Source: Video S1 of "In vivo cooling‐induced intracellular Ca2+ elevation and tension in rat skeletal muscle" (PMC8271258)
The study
The authors expose the spinotrapezius muscle of isoflurane-anaesthetised male Wistar rats, keeping its main nerve and blood supply, change the temperature of the fluid bathing it, and record calcium and tension. They also test caffeine and procaine, drugs that promote or inhibit calcium-induced calcium release.

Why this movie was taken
It is the basic recording of one temperature cycle, from about 20°C to about 0°C and back to about 20°C, apparently in buffer without either drug. The muscle's distal end is detached and tied to a strain gauge. Fibres are loaded with fura-2, a calcium dye excited at 340 and 380 nm; the pseudocolour shows the 340/380 ratio, which rises with calcium (not calibrated to concentration). No colour key is visible in the supplied frames; warmer colours presumably mean a higher ratio. Single view of many fibres; image pairs about every 1.5 s, played at 4× speed. The matching figure covers 180 s. No clock, temperature readout or scale bar is visible in the supplied frames.

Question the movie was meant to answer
Does the fura-2 ratio in muscle fibres change during cooling and rewarming, and if so when and where, and do the fibres move?

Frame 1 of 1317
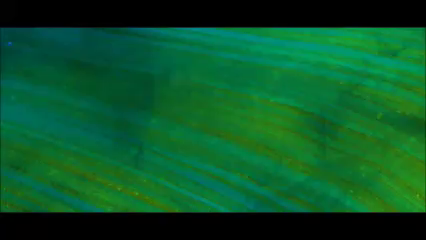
The spinotrapezius fibres run side by side as long, multinucleated cells, each keeping its cytosolic calcium low by pumping it into the sarcoplasmic reticulum (SR) with the ATPase SERCA. Normally a nerve-driven action potential spreads into the T-tubules, where voltage sensors open ryanodine receptors (RyR1); the released calcium binds troponin, myosin pulls on actin, and SERCA then restores rest. Cooling puts this balance under strain without any nerve command. In other muscle preparations, cold slows SERCA steeply and can increase the opening of ryanodine receptors, so calcium could build up, and rapid cooling can even cause contracture. Cold also slows the myosin motors, so calcium and shortening need not rise together.

At the start, presumably near 20°C, the fibres look close to rest: the fura-2 ratio sits in the lower-to-middle part of the presumed scale, with no fibre or segment standing out as a site of strong release. Neighbouring fibres differ modestly along their lengths, which could reflect different resting calcium or fibre types, but equally uneven dye loading or depth, since the ratio is uncalibrated. Small higher-ratio specks lie among the fibres; their identity is unclear. The fibres lie in smooth, gently curved parallel lines, with no obvious local contraction knots, although one frame cannot show whether they are moving.

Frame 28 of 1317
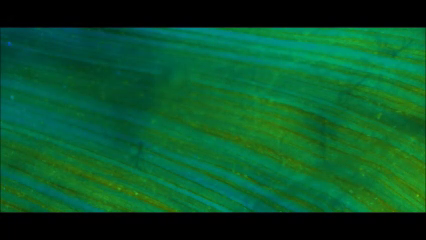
The fibres are holding their resting calcium: no fibre, segment or patch shifts its fura-2 ratio. If 1317 frames cover about 180 s, this interval lasts roughly 4 s, only a few image pairs. SERCA uptake and the small SR leak therefore seem balanced, as expected if the bath is still near 20°C or has only begun to cool. The same higher- and lower-ratio fibres keep their rank, so the differences between neighbours are stable rather than passing release events, though dye loading or depth could still explain them.

The fibres do not visibly shorten or slide either: the specks and the dark structures crossing the fibres stay in place. The sharper fibre borders come from video compression clearing, not a calcium change. They also reveal fine, branching dark lines running across the fibres, probably small blood vessels, whose haemoglobin would absorb light, though connective tissue or nerve branches are possible. This is a useful baseline for judging any later rise or contraction.

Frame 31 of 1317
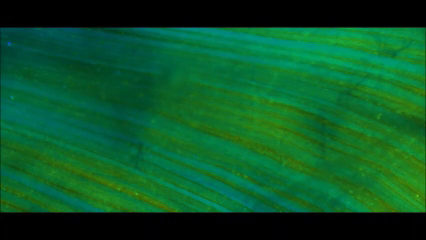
The fibres remain at rest, with no calcium release or contraction that can be told apart from image noise. If the movie covers about 180 s, this step lasts only about 0.4 s, less than the gap between image pairs, so it contains at most one new ratio measurement. The slight, diffuse shift in fura-2 ratio along some fibres follows no single cell and spreads from no point, so it is too small to read as calcium leaving the SR.

The bright speck between the fibres and the dark branching structures, probably vessels, hold their positions, so the fibres are not measurably shortening or being pulled. SERCA is probably still matching the SR leak. A slow rise caused by weakening uptake could not be seen over so short a time, so this does not show whether cooling has begun.

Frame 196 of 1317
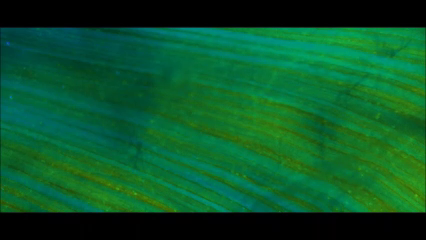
The fibres still hold their calcium near rest: over about 22 s, if the movie spans 180 s, no fibre or patch develops a sustained rise in fura-2 ratio. The higher- and lower-ratio fibres keep their rank, and the faint tint changes along the lower-ratio fibres are no larger than the flicker between frames. SERCA is therefore probably still keeping up with the SR leak. Without a temperature readout, the bath could still be near 20°C, or cooling could have begun without yet upsetting this balance.

The muscle does creep very slightly along its fibre direction. Small specks and the dark, probably vascular, branches shift the same way, gradually and mostly in the later part of the interval. With no calcium rise or local bunching of fibres, this looks more like passive settling against the strain gauge, a bath-flow effect or stage drift than active shortening. A small change in resting tension remains possible, but tension is not visible here.

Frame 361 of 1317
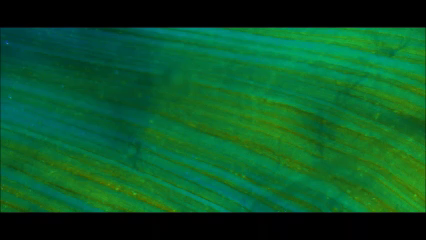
The fibres still keep their cytosolic calcium close to rest, now roughly 50 s in if the movie spans 180 s. No fibre or segment stands out with a rise in fura-2 ratio, and nothing resembling a calcium wave travels along a fibre. Averaged over the whole field, however, the ratio edges up by the end, by little more than the frame-to-frame flicker, and neighbouring fibres keep their rank. This could be the first slight excess of SR leak over cold-slowed SERCA uptake, with calcium-binding proteins such as parvalbumin hiding part of it, but cooling can also change fura-2's calcium affinity. So small a change does not show which.

The muscle keeps creeping slightly and gradually: specks and the probable vessel branches move together by about a speck's width or less. Fibre spacing and curvature stay the same, with no jerk or local bunching. This again favours passive drift or settling over active shortening, although a small change in tension cannot be excluded.

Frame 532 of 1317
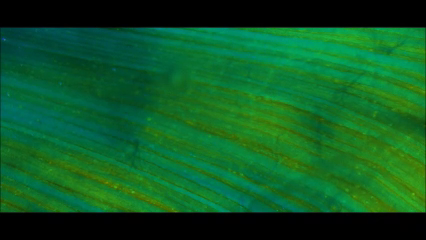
The fibres now gain fura-2 ratio slowly and almost everywhere, about 73 s in if the movie spans 180 s. The gain is small, but averaged over the field it builds up step by step, stays above the earlier flicker, and appears in nearly every region, in higher- and lower-ratio fibres alike. No wave or local hot spot appears, so this is not abrupt RyR1 release. A gradual excess of SR leak over cold-slowed SERCA would raise cytosolic calcium this way. A fall in bath temperature that changes fura-2's calcium affinity would also lift all fibres together, and the evenness of the gain makes that alternative strong here.

The muscle creeps a little further, faster near the end, now obliquely rather than simply along its fibres: specks and probable vessel branches at widely separated sites move by similar small amounts, partly across the fibre axis, while fibre spacing and curvature hold. Such nearly uniform motion fits drift or passive settling better than local shortening, though a slow change in tension pulling the whole field remains possible.

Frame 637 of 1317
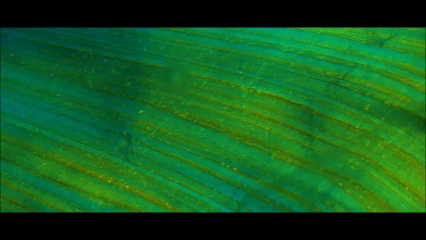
The muscle moves faster in the later part of this roughly 14 s interval, about 87 s in if the movie spans 180 s. Probable vessel branches and specks across the field first creep, then shift together. They travel obliquely, partly across the fibres. Out-of-focus shading stays put, so the tissue is moving, not the recorded image as a whole. Widely separated landmarks move by similar amounts, so most of this is bulk displacement. Contraction outside the view could be pulling these fibres, but changing bath flow or settling could also do so.

The fibres keep gaining fura-2 ratio across nearly the whole field, in steps through the interval, and more quickly than before; the higher-ratio fibres rise at least as much as the lower ones. This fits cytosolic calcium accumulating as cold slows SERCA and RyR1 leak begins to win, although a temperature effect on fura-2 could contribute to so general a change. Some higher-ratio fibres also look more speckled, but fine detail is sharpening at the same time, so that may be focus. No wave or abrupt release is visible.

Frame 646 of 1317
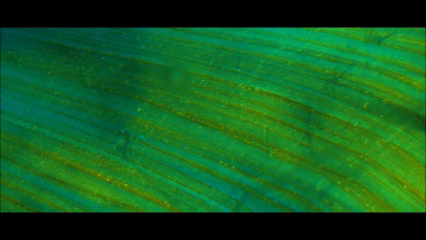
The muscle is still being displaced, with no clear new calcium signal. Over about 1.2 s, if the movie spans 180 s, specks and probable vessel branches move a few speck widths at most, mostly along the fibres with a smaller component across them. Landmarks at both ends of the field shift by similar amounts and fibre spacing holds, while the out-of-focus shading stays put. The visible fibres are therefore mainly being carried, not bunching locally. Probably, fibres beyond the view are starting to shorten against the strain gauge, but a mechanical effect of changing bath flow remains possible.

The fura-2 ratio holds the level it has reached and does not rise further in this step, in lower- or higher-ratio fibres: the region followed closely keeps its pattern as it moves, with no wave or hot spot. The interval holds about one new image pair, so it neither confirms nor excludes slow calcium gain from weakening SERCA. The speckling noted earlier does not strengthen, which makes it weak evidence for release.

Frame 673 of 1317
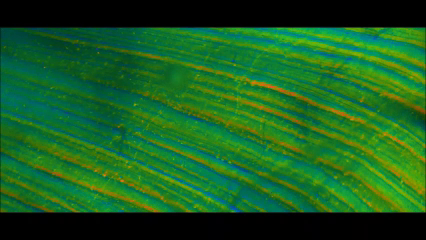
The muscle is moving faster, probably because some fibres are starting to contract in the cold, but the sudden pattern is not good evidence of calcium release. In one step, streaks of higher and lower fura-2 ratio appear side by side along fibre edges across the whole field, then stay put. Global SR release should raise the ratio inside fibres, and would not lower it beside each one. Paired streaks are expected when tissue shifts between the 340 and 380 nm exposures, and specks and probable vessels do jump obliquely, partly across the fibres, at the same moment, while the out-of-focus spot stays still.

Fibre interiors show no clear common rise. Cold-slowed SERCA and leaky RyR1 could still be adding calcium, but the streaks hide small changes and this interval holds only one or two image pairs. Passive pull or bath flow could also move the tissue. The earlier speckling, tentatively read as calcium gain, may likewise have been motion.

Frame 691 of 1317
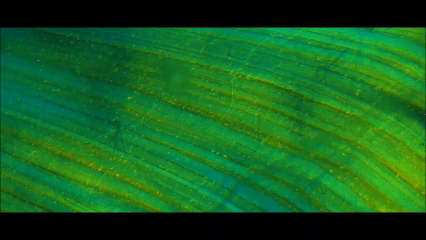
The muscle's sudden streaks of high and low fura-2 ratio vanish together at the next image update, although the fibres take another oblique step at that moment. Their disappearance across the whole field at once still fits motion between the 340 and 380 nm exposures: streaks need movement within the pair, while movement between pairs leaves none. Had they been released calcium, SERCA, especially if slowed by cold, would be unlikely to clear it within about one image pair, and clearance would not raise the low streaks at the same moment.

The fibres continue in the same direction as the earlier pull, in two steps. The first goes largely across the fibres, the second more along them, and then they hold still for the last updates' frames. Probable vessel branches and specks at both ends shift by similar amounts, and no strong edge streaks return. Shortening outside the view could be pulling them, but no local bunching shows active contraction here. With the streaks gone, fibre interiors show at most a slight, diffuse gain in ratio, with no wave or hot spot. Slow SR leak into the cytosol remains possible, but a large global release has not yet appeared.

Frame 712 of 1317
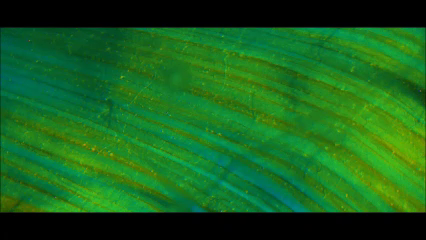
The muscle enters its strongest pull so far, probably because cold-activated fibres, here or outside the view, are shortening against the strain gauge. Over about 3 s, if the movie spans 180 s, probable vessel branches and specks across the field move by similar amounts in successive steps, obliquely, both along and across the fibres, while the out-of-focus spot stays still. Fibre spacing holds, so the visible fibres are mainly being carried, and local shortening is unproven. Bath flow remains a weaker alternative.

Intense paired streaks of high and low fura-2 ratio return with this motion, last through about two image updates, then vanish together. This repeat supports motion between the 340 and 380 nm exposures rather than rapid SR release and reuptake. With the streaks gone, some fibres at the right and lower edges show a modestly higher ratio, but tissue has also moved into view there. Slow calcium gain from cold-weakened SERCA is plausible; field-wide release is still not evident.

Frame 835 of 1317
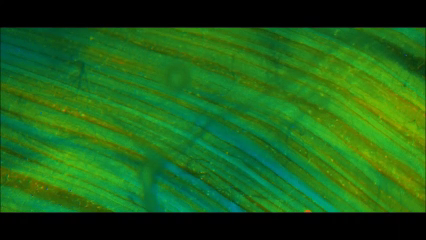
The muscle is being drawn steadily in one direction, probably by a sustained, contracture-like pull as cold-slowed SERCA lets calcium build up. Over about 17 s, to roughly 114 s if the movie spans 180 s, fibres and probable vessel branches travel obliquely, fastest early, and do not return; a twitch would relax. Motion is no longer near-uniform: left landmarks travel clearly farther than right ones. The visible segments are therefore, if anything, slightly stretched, perhaps by stronger shortening beyond the left edge, although tilt or bath flow could contribute.

Paired streaks in the fura-2 ratio flare and vanish three times, strongest at the first flare, again fitting motion between exposures. The right-hand bundle then gains ratio modestly and gradually, even when followed by its own landmarks. This is better evidence for slow SR leak outrunning uptake, though cold also alters fura-2. The lowest-ratio fibres stay low, so any gain is uneven. A small, very high-ratio spot appears at the lower edge at the end; whether it is local release or simply carried into view is unclear.

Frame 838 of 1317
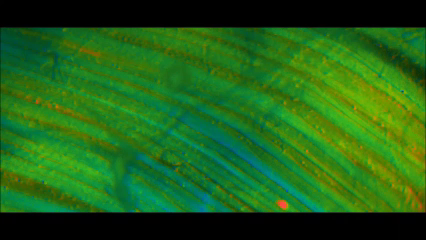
The muscle is suddenly dragged much faster, probably because cold-activated fibres outside the view shorten abruptly against the strain gauge. Probable vessel branches, specks and fibres all jump within a single image update, so the move took at most about 1.5 s. They continue mainly along the fibres at the left and slightly more obliquely at the right. Left and right landmarks travel equally, so this step carries the visible segments rather than shortening or further stretching them. A slip of the attachment or a bath disturbance could also cause it.

One upper-left fibre now shows a short, distinctly high-ratio patch where there was only a faint trace before the jump, and specks along a second left-hand fibre also stand out. Paired high and low edges reappear with the motion, so one image cannot prove release, but a single patch inside one fibre is less easily explained that way and may be the first focal SR calcium release. The very high-ratio spot moves with its neighbours and is now fully exposed, so it was carried into view; it may be a calcium-overloaded, damaged cell, but its identity is unknown. Followed with the tissue, the right-hand bundle keeps its modestly raised ratio without a clear further gain.

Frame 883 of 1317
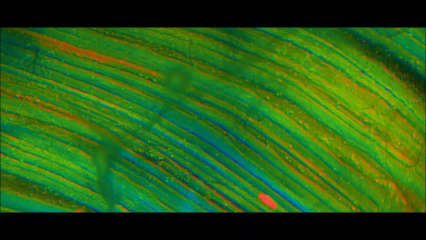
Individual fibres now show the first convincing local calcium rise. At the upper left, a short high-ratio patch lengthens severalfold along one fibre axis within the first image update or two, then strengthens while most neighbours stay lower. A second left-hand fibre rises more modestly. Both gains build over several updates when paired motion streaks are weak or absent, so they probably reflect cytosolic calcium. RyR1 leak outrunning cold-slowed SERCA, perhaps with calcium-induced release recruiting adjacent SR, could explain the spread; local membrane damage could too.

The very high-ratio spot also elongates along the fibres as it travels. My earlier reading of it as merely carried into view was incomplete: it is enlarging, perhaps as a spreading calcium overload inside a fibre.

The muscle keeps being pulled the same way, left landmarks somewhat farther than right, so the visible segments are not shortening overall. The final field-wide paired streaks again fit motion between exposures, and the right-hand bundle's further gain is slight.

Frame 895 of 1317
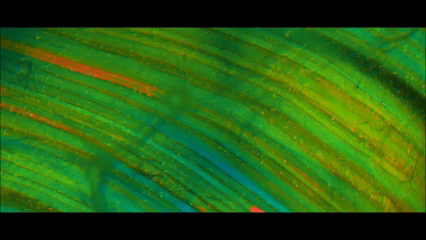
The upper-left fibre is holding its raised calcium, which strengthens the case for real cytosolic accumulation. Field-wide paired streaks flare and then vanish within about 1.6 s, yet this fibre's high fura-2 ratio remains, looking fuller and more uniform across its width. The second left-hand fibre also stays raised, more weakly, while the lowest-ratio fibres stay low. RyR1 leak outrunning cold-slowed SERCA could sustain such patches, but their confinement to a few fibres also fits local damage or unequal cold sensitivity. The right-hand bundle shows no clear further gain.

The muscle appears to reverse the across-fibre part of its drag, but this is probably not relaxation. In two image updates all landmarks jump the same way by nearly the same amount, and the out-of-focus central spot, fixed until now, jumps with them and slightly farther. The whole preparation or its support probably shifted relative to the camera, which would also cause the streaks. Relative to the spot, the tissue is still being drawn slightly in the old direction, consistent with a continuing contracture outside the view. The very high-ratio spot is partly carried out of view, so its spread can no longer be judged.

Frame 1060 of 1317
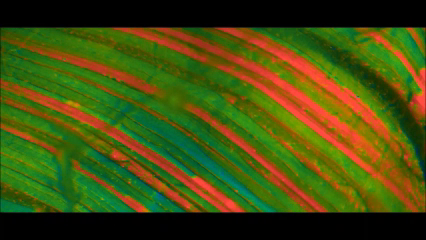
The muscle has entered widespread calcium overload, fibre by fibre. A central fibre first shows separate high-ratio patches, which join along its length within about 4 s (timed as before). The right-hand bundle then rises from a small focus and reaches the top of the scale roughly 15 s into the interval. The signal fills fibre interiors and persists for many updates, so it is not motion streaking. Such slow spread fits RyR1 leak amplified by calcium-induced release, with cold-weakened SERCA unable to clear it, rather than millisecond-scale action potentials. The number of fibres recruited makes local damage a weaker general explanation than I suggested earlier.

The lowest-ratio fibres gain much less and stay well below their saturated neighbours, so sensitivity to cold probably differs between fibres. They also begin to ease slightly before the end, while the overloaded fibres hold; the late plateau of these may be display saturation.

Landmarks at left and right continue the drag by similar amounts, then pause and partly reverse at the last update while the overloaded fibres stay high. Tension may be easing, perhaps with early rewarming, but displacement alone cannot show this.

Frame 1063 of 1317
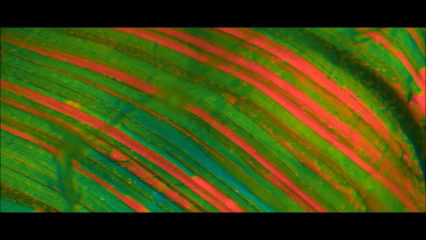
The overloaded fibres keep their high calcium, and nothing measurable changes: no fibre gains or loses fura-2 ratio, no high-ratio segment lengthens, and the specks and probable vessel branches stay put. This step lasts about 0.4 s if the movie spans 180 s, less than the gap between image pairs, so it may contain no new measurement. It cannot show whether SERCA has begun to recover, whether rewarming has started, or whether the partial reversal of the drag has really stopped.

The pattern itself is informative. High-ratio fibres lie directly beside low-ratio ones with sharp borders, as expected because adult skeletal muscle fibres are separate cells without gap-junction coupling, so calcium released in one does not pass into the next. Some apparent breaks along high-ratio fibres coincide with blurred, out-of-focus structures, which probably hide the signal there rather than marking where calcium spread stopped.

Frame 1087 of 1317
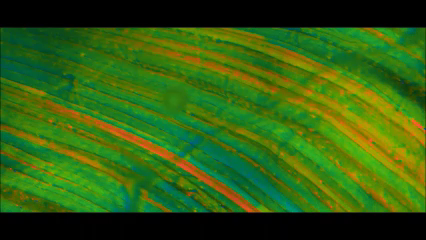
Most overloaded fibres are now clearing their calcium, faster than they gained it. The right-hand bundle falls from the top of the scale to a middling fura-2 ratio over about three image updates (roughly 3 s, timed as before), slightly at first and steeply at the end. The central fibre also fades. Followed by its own landmarks, the bundle really loses ratio rather than leaving view. Rewarming has probably begun, speeding SERCA and quieting RyR1 leak. The lowest-ratio fibres barely change, so a field-wide temperature effect on fura-2 is unlikely to explain everything.

One left-of-centre fibre stays high beside recovering neighbours, suggesting slower uptake, persistent leak or local damage.

The muscle also moves back, opposite to the cold-induced drag. Probable vessel branches and right-hand specks travel nearly equally, in similar steps, so visible segments are carried rather than locally lengthening. Falling calcium with this reversal fits a relaxing contracture, but tension is not shown. Late mottling probably reflects motion.

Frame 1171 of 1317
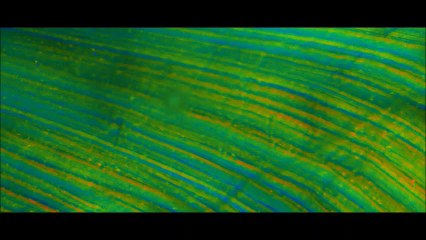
The last strongly overloaded fibre now loses its overload too. Over about 11 s, to roughly 160 s (timed as before), the left-of-centre fibre dims unevenly along its length, breaks into segments and matches its neighbours after about 6 s; followed beside its vessel landmark, it has not simply left view. The right-hand bundle drifts down more slowly. Rewarmed SERCA refilling the SR, with RyR1 leak falling, probably explains both. This recovery makes lasting membrane damage in that fibre, which I suggested earlier, unlikely; slower uptake or a larger calcium load fits better. The field as a whole still sits above its starting ratio, so recovery is well advanced rather than complete.

The muscle keeps returning opposite to the cold-induced drag, quickly at first and then in smaller, steady steps. Left, central and right vessels travel similarly while the out-of-focus spot stays fixed, so segments are carried, consistent with a relaxing contracture outside the view. The final field-wide paired high and low streaks again suggest motion between exposures, not renewed release.

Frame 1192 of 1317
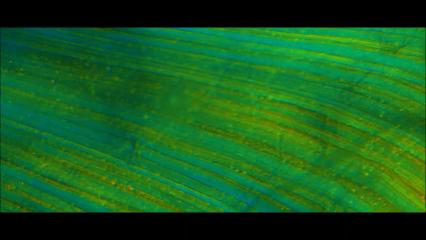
The fibres have shed their overload and the muscle keeps returning, but calcium may not yet be fully back to rest. The field-wide high and low streaks vanish together at the first image update (about 3 s in all, timed as before). Fibre interiors then show no new rise, which strengthens the reading of motion between exposures rather than renewed RyR1 release. Averaged over the field, about three quarters of the rise in fura-2 ratio has been reversed, and the right-hand bundle keeps a modestly higher ratio with no clear further fall. Rewarmed SERCA is probably close to balancing the SR leak; the remainder could be slow clearance, or a bath still cooler than at the start acting on the dye.

The muscle moves obliquely in about three similar steps, while the out-of-focus spot stays fixed. Left landmarks travel somewhat farther than right ones, toward them, mirroring the uneven drag during cooling. The visible segments are probably recoiling from slight passive stretch as a contracture beyond the left edge relaxes, although tilt or bath flow could contribute.

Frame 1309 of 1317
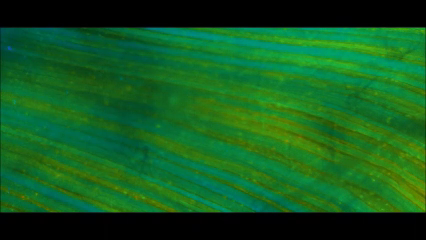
The muscle comes to rest with its overload gone but its fura-2 ratio not quite back where it started. Fibre interiors hold a low-to-middling ratio over about 16 s (timed as before, reaching roughly 179 s) and no overloaded segment returns. Matched region by region with the opening of the movie, however, the same tissue sits slightly higher everywhere, and some individual fibres, at the left and in the right-hand bundle, clearly higher. Averaged over the field, about one fifth of the rise remains and is barely falling. Rewarmed SERCA and the SR leak may have settled at a slightly higher resting calcium, or some fibres may clear slowly; a bath not fully rewarmed, dye changes or focus could also leave such a residue. Fading specks and fibre borders accompany a slight softening, so they are not evidence of uptake.

The return continues for about the first 5 to 8 s, slows, then stops. Left vessel branches again travel somewhat farther than right ones, supporting passive recoil as a contracture beyond the view finishes relaxing. Most of the calcium fall preceded the end of movement, as slow relaxation or tissue elasticity could explain, though bath settling remains possible. The visible overload was therefore largely reversible, which argues against widespread membrane rupture, but tension and lasting damage are not measured here.

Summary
Resting fibres keep cytosolic calcium low because SERCA returns it to the SR as fast as RyR1 leaks it; in other preparations cold slows SERCA and favours RyR opening, although rapid cooling of frog skeletal muscle releases much calcium only with a little caffeine (PMC3337403). Times assume the movie spans 180 s. The fura-2 ratio is steady at first, then rises slowly across the field, clearly from about 53 s. The muscle is dragged obliquely, faster from about 80 s, with a large jump near 114 s, when a high-ratio patch appears in one fibre. Patches then lengthen along single fibres, and by about 140 s many fibres are at or near the top of the scale beside low-ratio neighbours. Leak outrunning cold-slowed uptake, amplified by calcium-induced release, probably explains this. Most fibres lose ratio steeply by about 149 s and the last strongly overloaded one by about 160 s, probably as rewarming restores SERCA. About one fifth of the field-wide rise remains at the end. The muscle returns nearly to its starting place in the field and stops by about 170 s. The overload was largely, not completely, reversed.

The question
Partly answered. The ratio clearly changes: it is steady through frame 196, rises slightly and diffusely by frame 532, shows a focal patch at frame 838, is high in many fibres at frame 1060, falls by frame 1087 and stays somewhat above its start in frames 1171 to 1309. A small gain is general; the large one is fibre by fibre and patchy along fibres. The muscle moves away (mainly frames 568 to 1051) and back (1060 to about 1240), mostly as bulk displacement; shortening of visible fibres is not shown. A probable shift of the whole preparation at frames 883 to 895 makes its full mechanical return uncertain. Assigning these changes to cooling and rewarming rests on the protocol, because no temperature is displayed. The ratio is uncalibrated and may saturate, temperature affects fura-2, and motion makes transient streaks.

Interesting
First, neighbouring fibres respond very differently at frame 1060. This could reflect fibre type, SERCA or RyR1 content, or earlier injury. The difference is fairly certain; its cause is not. Map the fibres, repeat the cycle, then stain for myosin isoforms, SERCA and membrane damage.

Second, overload begins as separate patches that join along a fibre over seconds. This suggests regenerative SR release from weak sites, but local cooling or membrane leak could also do it. I am moderately sure of the spread. Faster imaging with a less temperature-sensitive, low-affinity dye, local temperature measurement and calcium-free bath would separate these.

Third, a slow field-wide ratio gain is detectable before the large movement, and much of that movement precedes the overload of visible fibres. The muscle starts back about when overload begins to fall, and keeps moving after most of it has gone. Slight general calcium gain may already raise tension, or the early gain may be only the dye cooling; elastic recoil may be slow. The order is fairly certain, the mechanism speculative. Synchronise wide-field imaging with the strain gauge and bath temperature, and repeat with a myosin inhibitor.

